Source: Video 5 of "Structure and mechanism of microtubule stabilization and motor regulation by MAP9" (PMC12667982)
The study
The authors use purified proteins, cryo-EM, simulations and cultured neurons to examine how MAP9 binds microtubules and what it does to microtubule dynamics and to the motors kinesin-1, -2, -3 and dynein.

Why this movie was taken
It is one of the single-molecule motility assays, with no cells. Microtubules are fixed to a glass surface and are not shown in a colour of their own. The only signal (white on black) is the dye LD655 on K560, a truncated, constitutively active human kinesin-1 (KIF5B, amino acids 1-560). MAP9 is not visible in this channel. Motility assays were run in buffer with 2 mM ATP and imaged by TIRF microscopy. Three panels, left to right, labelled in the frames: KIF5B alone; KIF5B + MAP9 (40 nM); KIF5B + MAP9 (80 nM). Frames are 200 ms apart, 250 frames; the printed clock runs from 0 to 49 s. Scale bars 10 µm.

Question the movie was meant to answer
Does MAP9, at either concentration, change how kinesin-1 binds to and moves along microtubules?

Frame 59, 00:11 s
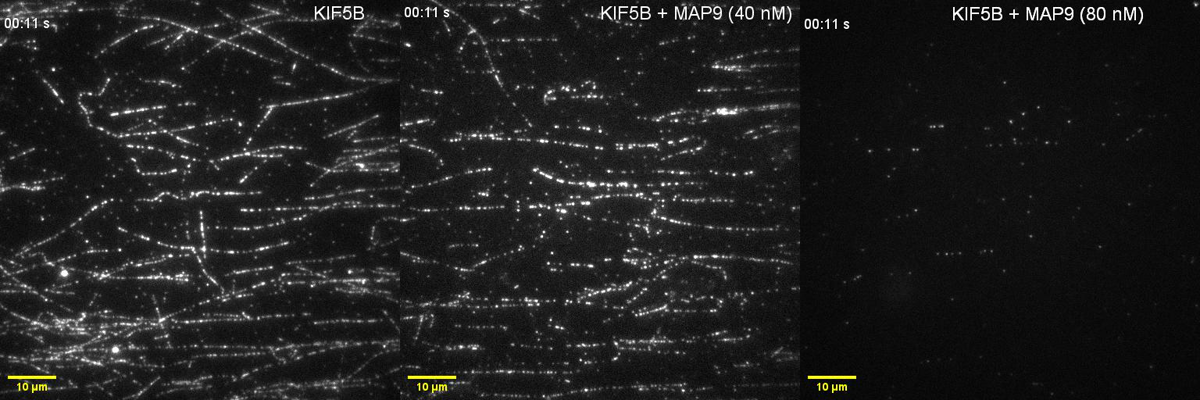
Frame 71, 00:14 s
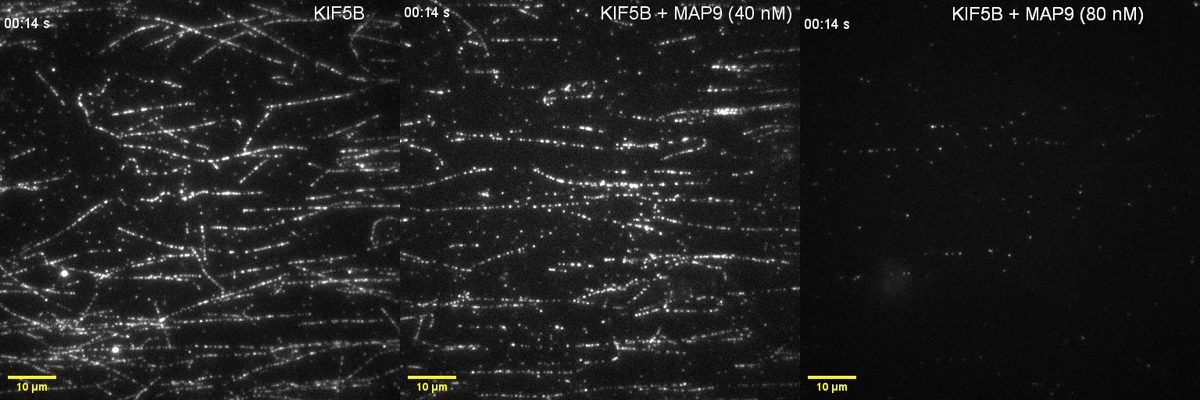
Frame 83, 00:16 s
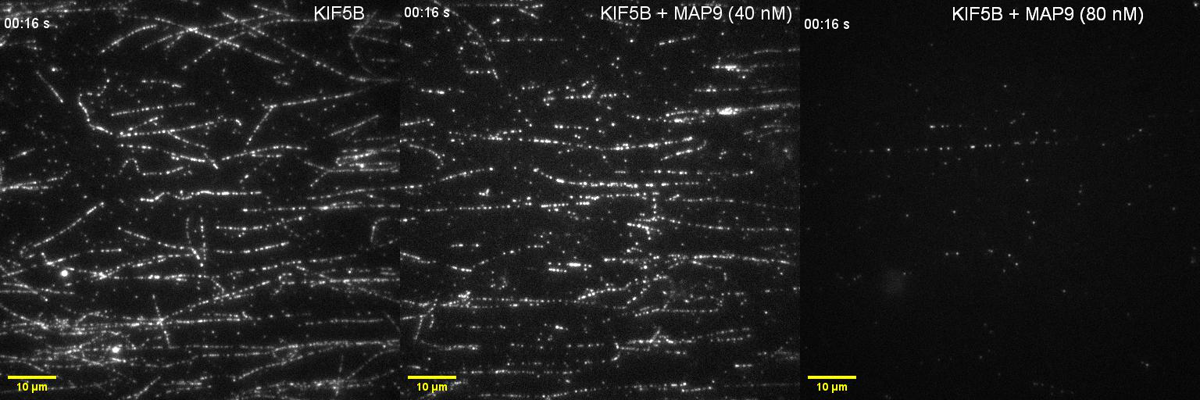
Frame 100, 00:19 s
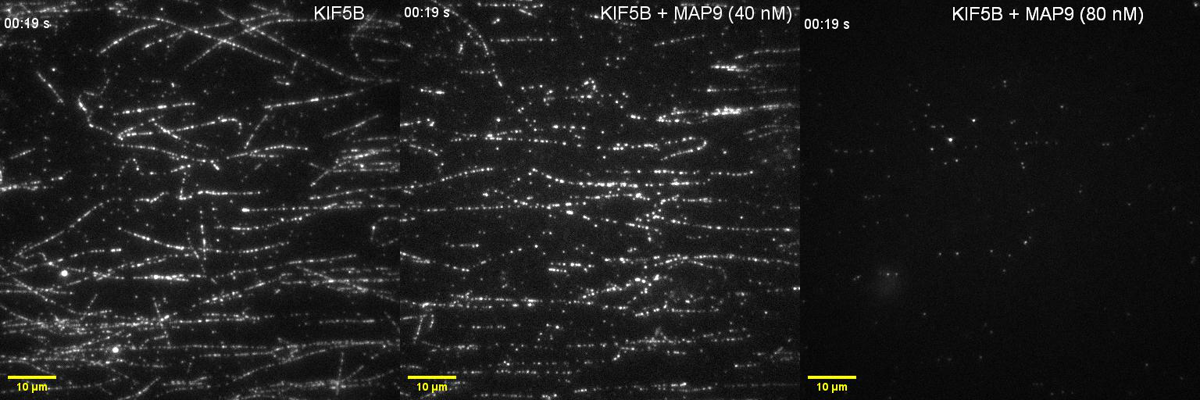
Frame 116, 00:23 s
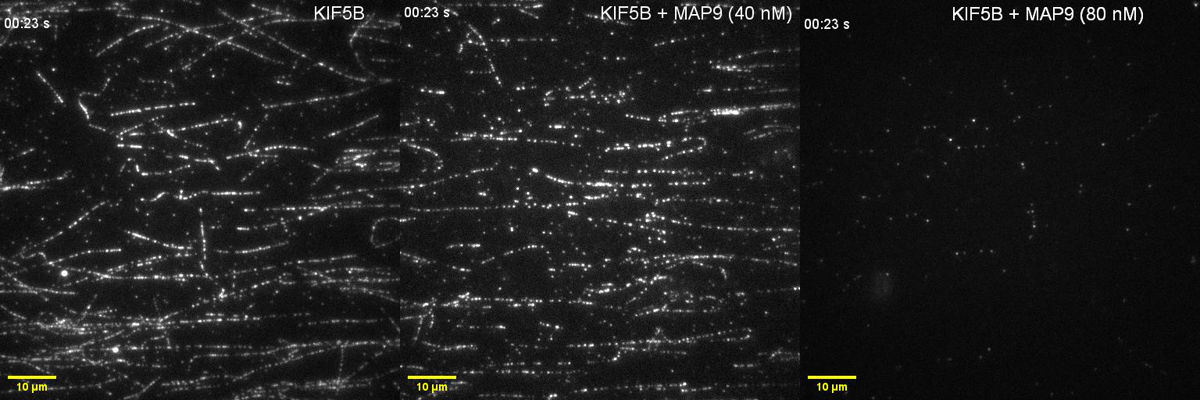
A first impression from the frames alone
Few motors bind at 80 nM MAP9, but many that bind stay in place for seconds. Seen: about half of the spots on the long row at 41 and 49 s had kept their places for more than 5 s, a few for far longer, while neighbouring spots came and went in a second or two. Known: a pure obstacle usually lowers landing and shortens runs, and a walking KIF5B leaves its position within a fraction of a second. Inference: there are two classes of bound motor, one transient and one held. MAP9 could trap a motor or stop it stepping without ejecting it, or an inactive fraction of K560 may be exposed once active motors are excluded.

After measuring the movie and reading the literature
Stuck kinesins with MAP9, and without it
With 80 nM MAP9 about half of the few kinesin-1 motors left on microtubules sit still for many seconds, but stuck motors are there without MAP9 too, and this movie cannot tell whether MAP9 traps motors or only thins out the walking ones.

What could not be tested comes first: no dead-motor control, no stated motor dose in the Methods I read, no visible MAP9, and one field per condition. The cause of the holding is therefore inferred.

The observation holds. Kinesin-1 normally walks off a spot in a fraction of a second, but with 80 nM MAP9 kymographs show vertical lines beside brief events. At five frames, 84 of 161 tracked spots (13 of 34 to 19 of 30) had been there at least 5 s, and 291 dwell times split into classes of about 0.9 s and 9 s. Drift, frozen frames and glass sticking do not explain it.

Whether MAP9 causes it is less clear than I first wrote. Stuck motors exist without MAP9: 986 static tracks there, and a persistent signal that survives removal of permanent structure (0.07, interval 0.05-0.09), where simulated walkers give none. Static tracks per micrometre are fewer at 80 nM (0.34) than at 0 nM (0.61), although injected test holds show that crowding hides more of them at 0 nM (31 of 108 recovered, against 70 of 96). So counts give no sign of extra held motors.

Other results count the other way. The static share rises from 8.4% (986 of 11,785 tracks) to 13.0% (82 of 631), and the cleaned persistent signal from 0.07 to 0.15. The share is flat from 40 to 80 nM, which simple removal of walkers does not predict. With spot brightness included, static density could be up to about twice as high at 80 nM. 

A direct test of trapping is whether held motors also walk. Seventeen of 92 long tracks do, but so do 12 of 88 artificial motionless spots put through the same linking, so this is mostly a tracking effect. Six of 92 slow creepers, absent among the artificial holds, remain as weak support. The paper's kymograph at 160 nM of the MAP9 binding domain seems to show a few lines that both hold and slant.

I favour a static sub-population that MAP9 reduces less than it reduces walkers (about 60%), with trapping of active motors at about 30%. 

The paper's text says only that kinesin-1 is completely inhibited and counts processive runs, but Fig. 3b plots vertical K560 lines at 0, 40 and 80 nM. Kinesin stuck on microtubules coated with the MAP7 binding domain and immotile KIF5C with septins are published. What remains new is the numbers, for KIF5B in this single movie. Real, ordinary, and in need of a control.

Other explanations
(1) MAP9 holds active motors on the lattice: about 30%. For: higher static share at 40 and 80 nM; 6 of 92 long tracks are slow plus-end creepers, against 0 of 88 injected holds; ED Fig. 10c at 160 nM MAP9-MTBD seems to show vertical lines with a slanted start or end. Against: hold-plus-walk tracks are not more than the linker makes by chance: 17 of 92 real (18 in my first count, which also included a mixed track) against 12 of 88 injected motionless holds; backward steps 3 of 92 against 1 of 88. 
(2) Re-landing at fixed sites read as one hold: about 5%. Some kymograph columns recur. 
(3) Stuck to glass: under 3%; 18-fold enrichment on microtubules. 
(4) Drift, frozen frames, clipping, bleaching: under 2%; bleaching shortens holds.

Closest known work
PMC8985661 (opened, passages): without the MAP7 projection domain, kinesin 'was stuck on MTs decorated with 36 nM MTBD and dissociated from MTs at increased ATP concentrations'. Same: kinesin-1 held on a MAP-coated lattice. Differs: MAP7 domain and a stepping assay. 
PMC10463263 (opened, passages): stationary KIF5C(1-560) on bare and septin-coated microtubules, with immotile particles marked; landing falls; pausing rises 1.7-fold with SEPT5/7/11 and is unchanged with SEPT2/6/7. Same: lower landing plus immotile kinesin-1 in both states. Differs: septins. 
PMC12667982 (source, opened): Fig. 3b plots the held K560. 
PMC5902456 and PMC4726810 were search hits only, not opened. 
Left as new: only the numbers, i.e. the two dwell classes at 80 nM and the static share across the three panels.

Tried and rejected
Hold-plus-walk tracks as evidence that held motors are active: rejected, 17 of 92 real against 12 of 88 injected motionless holds. Equal static density at 0 and 80 nM, claimed in my first version from uncorrected autocorrelation: withdrawn, because permanent structure inflated the 0 nM value. The uncorrected 5 s shares (0.29/0.42/0.34) are no longer used to compare doses. Creep within static windows: median 0.0025 um/s, sign test p=0.11, signed-rank p=0.001; not claimed. Brightness as a mark of aggregates: held and transient spots overlap. KIF1A dose comparison: 7-20 um of filament in Video 3, too little.

